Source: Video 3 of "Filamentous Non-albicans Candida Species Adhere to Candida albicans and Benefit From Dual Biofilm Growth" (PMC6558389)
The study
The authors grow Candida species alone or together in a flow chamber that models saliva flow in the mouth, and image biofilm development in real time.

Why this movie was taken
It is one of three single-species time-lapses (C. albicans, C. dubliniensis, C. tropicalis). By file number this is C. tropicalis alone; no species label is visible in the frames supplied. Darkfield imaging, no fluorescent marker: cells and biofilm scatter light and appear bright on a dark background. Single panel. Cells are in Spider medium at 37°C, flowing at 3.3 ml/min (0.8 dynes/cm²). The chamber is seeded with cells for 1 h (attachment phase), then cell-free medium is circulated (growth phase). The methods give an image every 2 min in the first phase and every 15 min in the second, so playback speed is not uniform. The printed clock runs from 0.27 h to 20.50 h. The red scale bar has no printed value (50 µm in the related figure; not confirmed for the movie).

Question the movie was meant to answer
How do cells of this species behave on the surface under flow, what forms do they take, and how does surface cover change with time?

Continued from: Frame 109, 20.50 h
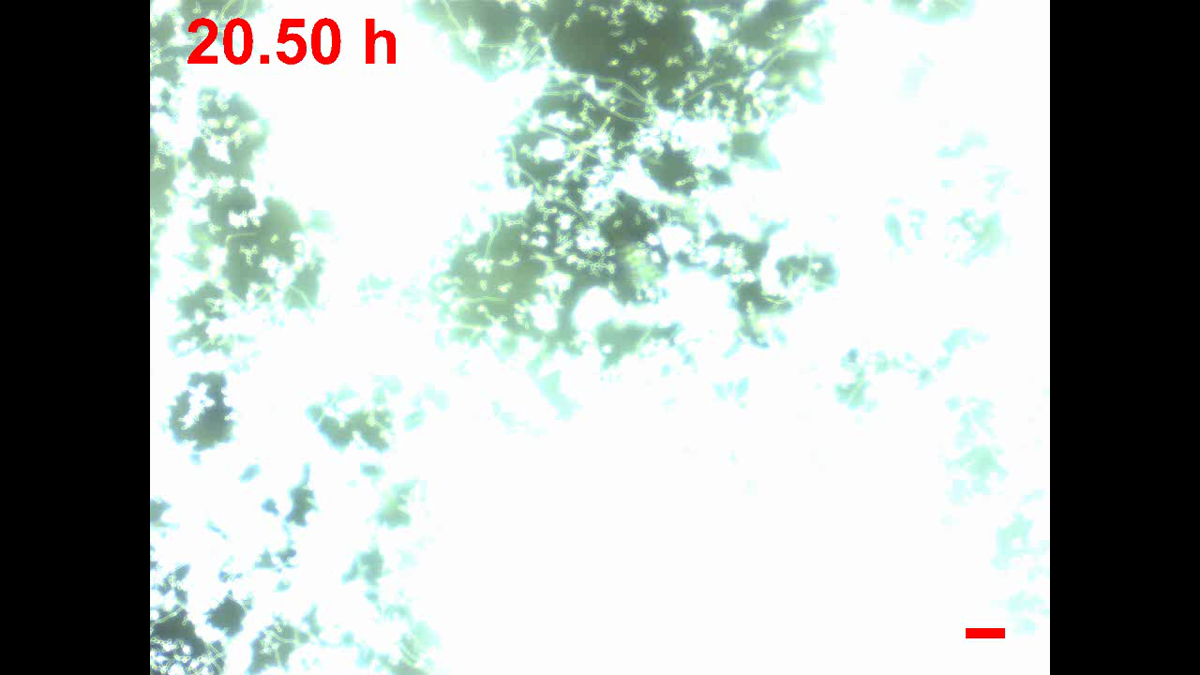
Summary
Candida tropicalis (species named in the supplement's caption) builds this biofilm through arrival, in-place growth and sudden, field-wide exchange under flow. By 1.00 h, yeasts and small groups occupy about 2.5 times as many sites as at 0.27 h, although arrival is slowing; some slide or probably roll, and some start polarised growth. From 2.00 h, cells mostly stay put between views, but abrupt steps repeatedly remove or move many yeast groups at once while most thin filaments stay. Filamentous founders link into an open network by 7.50 h. Yeast-form cells then pack the older filament stretches, probably by subapical budding plus capture, producing thick bands by 10.75 h. Patches between the bands expand by 12.75 h, and a nearly continuous but gap-ridden layer forms by 14.75 h. The centre sheds cells between 16.75 and 17.00 h, partly recovers, then sheds again by 18.25 and 19.25 h. At 20.50 h, thick masses surround depleted patches where filaments and small yeast groups remain. Adhesion, growth and probably flow disturbances set this balance; neither molecules nor flow are recorded.

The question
The movie answers partly. Behaviour is clear: cells attach, sometimes move, grow in place, and are lost or replaced mainly in steps. Forms are mixed: single and budding yeasts, branching chains and long filaments, with yeast-form cells dominating the later layer (4.25, 10.75 and 14.75 h). Whether every filament is a true hypha is unresolved, because septa and constrictions are not clear. Cover rises from scattered cells to roughly a tenth of the field at 7.50 h, a quarter at 10.75 h, over half at 12.75 h and a nearly continuous layer by 14.75 h. It then falls locally and partly recovers, remaining extensive but uneven at 20.50 h. Saturation and haze prevent reliable late measurements of cover or thickness. The paper's C. albicans and C. dubliniensis recordings show no comparable repeated exchanges during early growth, but single fields cannot separate species from run.

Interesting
1. Neighbouring colonies take different forms in the same medium: some extend filaments, others remain yeast-like (4.25 h). This could reflect heritable switching, cell age or local conditions. The difference is clear; the cause is unknown. Lineage tracking with a filamentation reporter, such as one for UME6, and regrowth of isolated colonies would test this.

2. Filaments resist the exchanges: in most steps from 4.25 to 9.25 h about 80-99% of thin filament length stays, against about 33-62% of small yeast groups. C. albicans germ tubes also adhere far more strongly than yeasts (PMC7595616), but lower drag or age could contribute. Preferential retention is well supported, its cause is not. Stepped shear on wild-type and filamentation-defective strains, with septum staining and adhesin mutants, could separate form from adhesion.

3. Yeast-form cells are released and redeposited across the whole field within single 15 min intervals, including the infilling at 14.25 h and the losses by 17.00 and 19.25 h. Flow pulses or bubbles acting on weakly held cells are likely, but unrecorded; spontaneous sloughing is possible. Logging pressure and flow, imaging faster, and comparing species in the same run with single-pass and recirculated medium would test this.

